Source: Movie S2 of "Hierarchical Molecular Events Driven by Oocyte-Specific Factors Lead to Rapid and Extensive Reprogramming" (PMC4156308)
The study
The authors inject several hundred permeabilized somatic cells into the large nucleus (germinal vesicle) of Xenopus first meiotic prophase oocytes, where the transplanted nuclei change their transcription without dividing. They ask how the nuclei's transcription and its protein machinery behave after transfer.

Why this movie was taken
It follows one general transcription factor, TATA-binding protein (TBP), brought in by the donor nuclei. Donors are human U2OS cells expressing GFP-TBP; green therefore reports TBP from the donor cell, not from the oocyte. No second marker is described for this movie. Single panel: green objects in the first frame are transplanted nuclei. For live imaging, germinal vesicles were isolated under mineral oil. Images are projected confocal Z sections, one every 3,700 s (about 1 h) overnight, starting 15 min after transfer; 16 frames, so about 15 h if each frame is one time point. No clock or scale bar is visible in the frames supplied.

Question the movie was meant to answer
How does the donor-derived GFP-TBP signal in the transplanted nuclei behave over time after transfer, and do the nuclei behave alike?

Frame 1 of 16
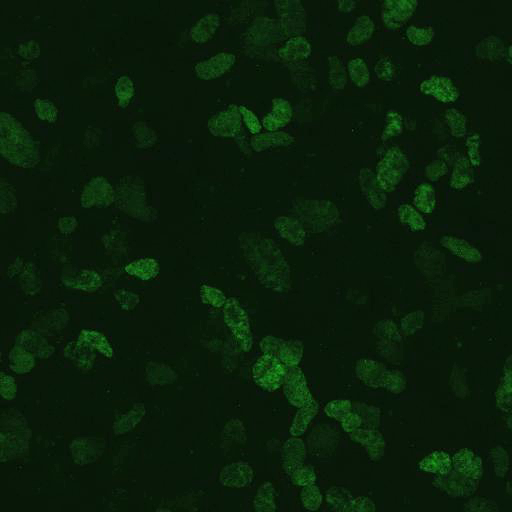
The donor nuclei have just entered a foreign transcriptional environment, and most still carry their own TBP. They come from permeabilized human U2OS cells and share the germinal vesicle of a Xenopus oocyte held in first meiotic prophase. In its home cell, TBP helps load RNA polymerases I, II and III onto promoters, within complexes such as TFIID. The germinal vesicle holds large stores of oocyte transcription factors, chromatin proteins and polymerase; in earlier transfer work, donor nuclei swell, exchange proteins with it and change transcription without replicating or dividing. Because only donor TBP bears GFP, the movie tests whether that machinery stays or leaves; unlabelled oocyte factors entering would go unseen.

About 15 minutes after transfer, dozens of nuclei, singly or in clusters, retain GFP-TBP well above the surrounding nucleoplasm. Permeabilization probably washed out some soluble protein, leaving much of the remainder chromatin-associated. TBP is mottled within many nuclei, and the darker patches may be nucleoli. The nuclei already differ: compact ones are often bright, whereas several larger ones are faint. The faint nuclei may have begun swelling and losing TBP, but unequal donor expression, original nuclear size or depth could also explain them, so this frame serves as the baseline.

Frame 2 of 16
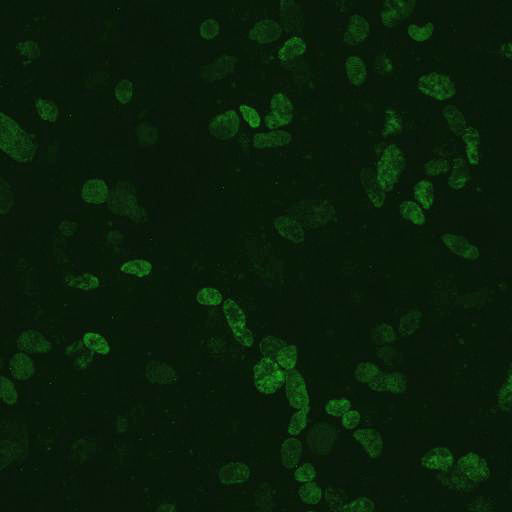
During the first hour, the nuclei begin losing donor TBP, but unevenly: together they lose about a quarter of the label. Several large nuclei that started faint have almost vanished into the nucleoplasm, and one elongated nucleus that was clearly labelled is now dim. Many compact nuclei keep an obvious, mottled signal, although several of these have dimmed slightly too. In living mouse stem cells, TBP stays bound to chromatin for only about a minute and a half on average (PMC6037474), so each molecule should come free many times in an hour. Released donor TBP probably diffuses into the enormous germinal vesicle, where it is diluted so far that the nucleoplasm barely brightens, and unlabelled oocyte factors could take its place unseen. Degradation or bleaching could add to the loss, and nuclei settling out of the imaged depth could explain some disappearances.

Several nuclei also change from angular or crumpled to smooth ovals. Of twenty that can be followed separately, more shrink in outline (eleven) than grow (three). Flattened nuclei are probably rounding up, or overlapping ones moving apart; general swelling has not begun, so it cannot account for most of the dimming.

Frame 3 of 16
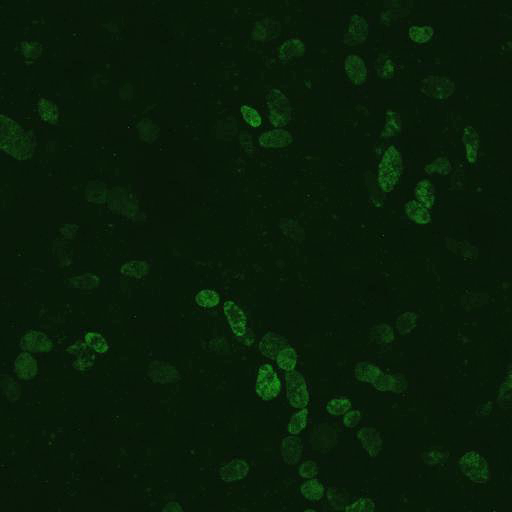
By about 2 h 20 min after transfer, the nuclei are losing donor TBP one by one rather than fading together, and the total drops by about two-fifths in this hour. One compact, round nucleus that was clearly labelled an hour ago is now a faint disc in the same place and no larger, so swelling alone cannot have diluted its TBP. Several other compact nuclei have dimmed strongly or disappeared, so compactness does not protect TBP; the complete disappearances could still include drift out of the imaged depth. Close by, other nuclei keep a strong, mottled signal with dark, probably nucleolar, gaps.

Because all share the same nucleoplasm and illumination, uniform bleaching cannot explain this contrast. Each nucleus probably starts losing TBP at its own time, perhaps when its envelope or chromatin becomes accessible to oocyte factors, and some then lose most of it within an hour. The surrounding nucleoplasm has brightened by less than one grey level since the start. That hints that some TBP leaves intact and spreads out, but the rise is too small to exclude degradation.

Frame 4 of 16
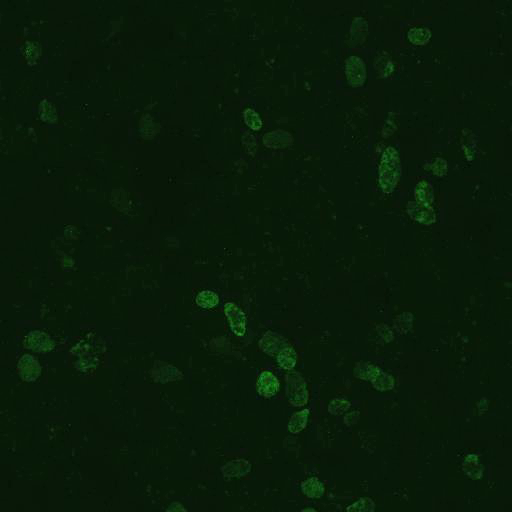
By about 3 h 20 min, the nuclei go on losing TBP at much the same pace as in the previous hour: the total falls by about two-fifths again, leaving roughly a quarter of the starting label. Many that were clearly labelled an hour ago, including the very large one at the edge of the field, are now indistinguishable from the nucleoplasm, while neighbours stay in place. That makes a shift of the whole sample in depth unlikely, though single nuclei could still have drifted. Starting level does not set the order: one nucleus that was already faint persists almost unchanged, whereas several brighter ones have gone.

Loss can also be uneven within a nucleus. One large mottled nucleus near the edge now keeps TBP mainly in a patch at one end, and another elongated one shows the same. Probably some chromatin domains release TBP later, or oocyte factors gain access from one side. A few compact nuclei keep strong, mottled TBP, so their chromatin probably still holds it.

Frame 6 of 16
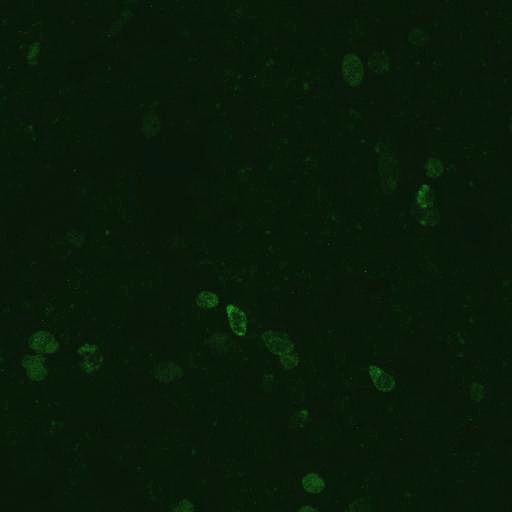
Donor TBP keeps leaving nucleus by nucleus, and by about 5 h 20 min several of the strongest holdouts have given way. The long, mottled nucleus dims in the first hour, then becomes a ghost of unchanged size, so TBP is removed rather than diluted. A bright round nucleus in the central cluster passes from even mottling to a one-sided remnant, then almost to nothing. Another nucleus loses its bright patch and becomes an evenly faint disc. Patches therefore mark the chromatin that gives up TBP last, but not how soon it will go: this nucleus had carried its patch since the first frame.

Other nuclei barely follow. One elongated nucleus close to that cluster keeps a bright rim and mottling around a dark interior, and one tip becomes about a quarter brighter while its total signal hardly falls. TBP-bearing chromatin may be gathering there, though rotation could stack more of it in the projection. Some large, faint nuclei hardly change. Such persistence under shared illumination argues against bleaching as the main cause. Differences in envelope permeability or chromatin state probably set the timing, but this movie cannot separate them.

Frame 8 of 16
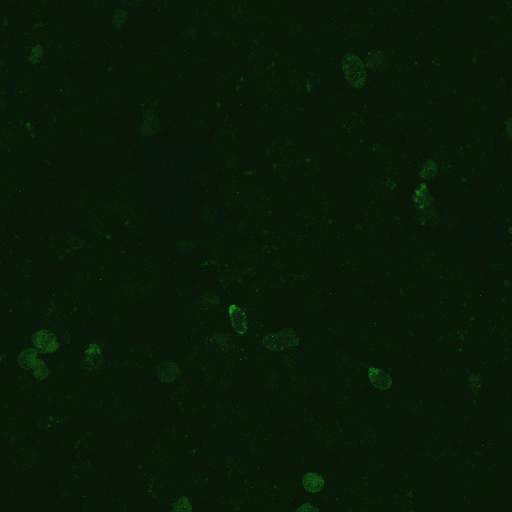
Donor TBP is now leaving some of the long-lasting holdouts, and the loss often runs across a nucleus from one side. The compact nucleus beside the bright elongated one, which had already lost about a third of its label, dims further within an hour and is barely a ghost by about 7 h 25 min, so its decline was gradual and then steep. The elongated nucleus keeps its rim and mottling for another hour, then fades along its body while the cap at one tip stays bright. A rounder neighbour that already had a cap at one end dims through its rounded body, while the cap barely changes. These caps probably mark chromatin that oocyte factors reach last or that binds TBP more tightly, though clumped TBP is possible, and the rounder nucleus's cap could be a smaller nucleus lying against it.

A round nucleus at the lower edge barely changes, so timing still varies widely between nuclei. In the cluster near the opposite edge, one lobed object resolves into two touching discs without losing signal. They are probably nuclei that had overlapped, or one nucleus changing shape, rather than a division.

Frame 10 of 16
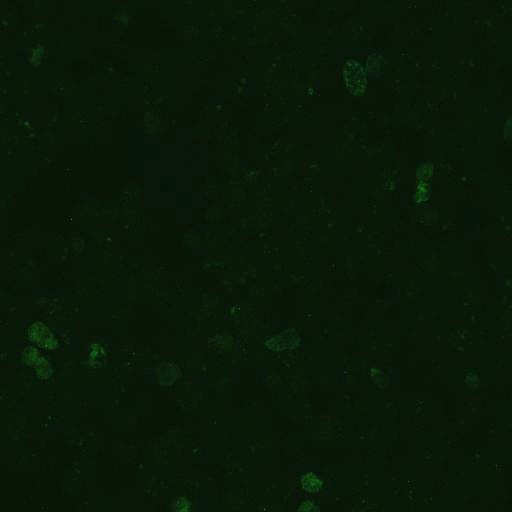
The two capped nuclei now give up almost all their remaining TBP, in a consistent order: the body empties first, then the cap. The elongated nucleus loses the rim and mottling along its body within an hour, leaving a small cap that breaks down to a few specks by about 9 h 30 min. Its rounder neighbour fades to a faint outline as its cap shrinks. The caps were therefore delayed sites of loss, not permanent stores, which fits chromatin reached last or binding TBP more tightly; the leftover specks could be clumped protein.

Other nuclei are slower. The round nucleus at the lower edge turns from fairly even to patchy and loses roughly a tenth of its label, so uneven release may be starting there. The large oval, whose outline is now about a quarter larger than at the start, becomes more net-like without losing total signal in this interval; its chromatin is probably opening out rather than releasing TBP. The cluster of three near the opposite edge keeps much of its TBP, and one member becomes longer at constant total signal, through swelling, deformation or rotation. Nearly ten hours in, timing still differs between nuclei sharing one nucleoplasm.

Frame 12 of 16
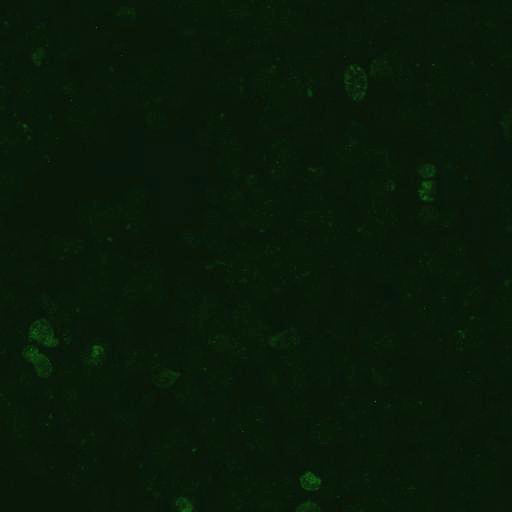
The nuclei have settled into a slow tail of TBP loss, in which late-releasing nuclei empty while a few still hold on. By about 11 h 30 min, the last specks of the formerly capped elongated nucleus are gone, and its rounder neighbour loses its cap within an hour, then nearly all its outline. So even these late sites give up TBP, making permanently trapped clumps less likely. The large pointed nucleus fades to a ghost of much the same size, again pointing to removal rather than dilution, and a small oval one disappears, though it could have drifted in depth.

The round nucleus at the lower edge and the large net-like oval each lose less than about a tenth of their signal, so mottling can last for hours and probably marks TBP still bound to chromatin. The cluster of three also keeps much of its TBP. Their chromatin is probably less accessible to oocyte factors. One faint disc becomes pointed without emptying, by deformation or rotation.

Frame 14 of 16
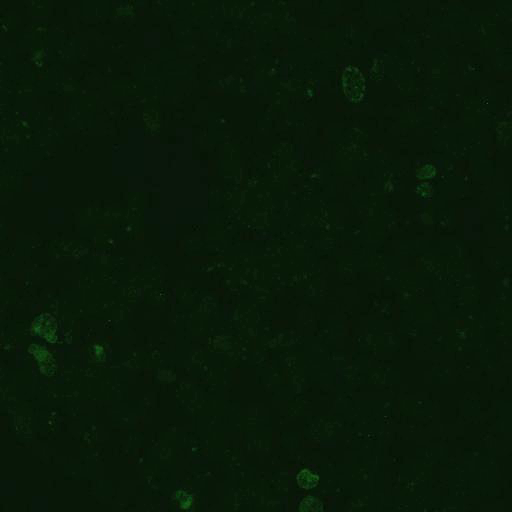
The remaining donor nuclei keep losing TBP at their own pace, and the contrast between close neighbours is as sharp as earlier. In one touching pair, the brighter nucleus, already patchy, changes little in the first hour, then loses about two-thirds of its label in the next and is reduced to faint specks by about 13 h 35 min, while its partner keeps nearly all its TBP. The faint nucleus that had turned pointed without emptying loses nearly nine-tenths of its signal in the first hour, so its delay has also ended. A small nucleus beside the clustered holdouts draws down to a patch at one end, the same late stage seen in the capped nuclei.

The large oval dims only modestly, keeping TBP in spots and along its rim, and the round nucleus near the lower edge still holds much of its label. In the cluster, the upper nucleus keeps nearly all its signal, and only its neighbour dims modestly. A nucleus that stays this bright after so many exposures leaves little room for bleaching. Donor chromatin that oocyte factors reach or displace more slowly probably explains the differences.

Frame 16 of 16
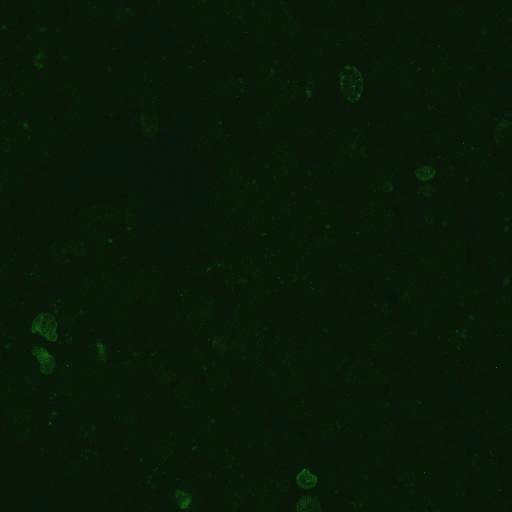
By about 15 h 40 min, donor TBP has gone from most nuclei: only about 4% of the starting label remains, in a handful that still resist. In the touching pair, the patchy nucleus loses its remaining specks within an hour and becomes a faint outline, while its partner stays labelled. The small nucleus beside the clustered holdouts also loses nearly half its label, much of it from the end patch.

The last holdouts change slowly. The round nucleus near the lower edge keeps a rim around a dimmer interior, the large oval keeps a weak net-like signal, and two more nuclei at the lower border stay labelled, one in a bright patch. The upper clustered nucleus holds as much label as it did 14 hours earlier, and the two discs below it now share one outline. TBP probably persists in these nuclei where oocyte factors reach or remodel chromatin slowly.

Over the whole movie, loss is extensive but asynchronous, ranging from hours to beyond the recording. Other work finds little or no TBP in Xenopus oocytes but abundant related TBP2, their predominant initiation factor (PMC2731028), which also enters transplanted nuclei (PMC4114836). TBP2 may therefore replace the donor factor. Neither that exchange, TBP degradation nor transcription is visible here.

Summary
Permeabilized human U2OS nuclei lie in the germinal vesicle of a Xenopus oocyte, whose large stores of transcription and chromatin proteins can enter and act on donor chromatin. GFP marks only donor TBP, so the movie reports how long the donor factor persists, not what replaces it. At 15 min, dozens of nuclei carry TBP at unequal levels, mottled around darker, probably nucleolar, regions. Total label falls by about 25 to 40% in each of the first four intervals, to about a quarter by 3 h 20 min and 8% by 7 h 25 min. Some nuclei become ghosts of unchanged size, and more shrink than grow in the first hour, so swelling cannot explain their dimming. Several lose TBP unevenly, keeping caps or patches that fade at different times between about 4 and 15 h. By 15 h 40 min about 4% of the label remains, in a handful of nuclei. Oocyte factors probably displace TBP from chromatin as they gain access, and the related factor TBP2, which predominates in oocytes (PMC2731028) and enters transplanted nuclei (PMC4114836), may take its place. Displacement, degradation, replacement and transcription are not directly visible.

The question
Donor GFP-TBP falls greatly after transfer, but the nuclei do not behave alike. The movie answers both points clearly at the level of signal. The number of labelled nuclei drops by about half between frames 1 and 4 and is low by frame 8, while a few remain labelled in frame 16. Neighbours sharing nucleoplasm and illumination diverge: in the touching pair, the initially brighter nucleus is nearly empty by frame 14 and a ghost by frame 16, while its partner stays labelled. One clustered nucleus shows no net loss from frame 2 to frame 16, so bleaching contributes little. The mechanism is only partly addressed: release, degradation and, for some nuclei, drift out of the imaged depth remain possible. A rise of less than one grey level in the nucleoplasm over the first two hours hints at release, but is too small to settle it.

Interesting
First, several nuclei hold TBP for hours, then lose 80% or more within one or two frames, although others decline steadily. In living mouse stem cells TBP stays bound for about a minute and a half (PMC6037474), so slow unbinding alone is unlikely to set delays of hours; envelope opening or chromatin decompaction could. I am fairly sure of the pattern and unsure of the cause. Faster imaging with a fluorescent dextran and labelled oocyte linker histone would show whether entry precedes loss.

Second, two nuclei empty from the body toward a terminal cap (frames 8 to 10), and in one the cap brightens by about a third between frames 3 and 7 before it goes. This could mean one-sided access, a domain that binds TBP tightly or gathers it, rotation, or in the other nucleus a small overlapping neighbour. I am moderately sure of the polarity, since projection limits it. Three-dimensional imaging with DNA and lamina labels, plus FRAP in cap and body, would separate these ideas.

Third, late holdouts keep TBP at the rim, in a net-like pattern or almost in full (frame 16). Compact chromatin may resist remodelling, or a few donors may never have been permeabilized; the published procedure leaves 1 to 5% intact (PMC2877800). In the companion YFP-RPB1 movie, some round bodies that exclude the second label keep a donor-channel signal to the end, which fits poor access, though autofluorescence is possible. Confidence is low. Lamina and heterochromatin markers, a permeability dye, unlabelled donor controls and RNA labelling could test this and show whether holdouts remain transcriptionally unreprogrammed.

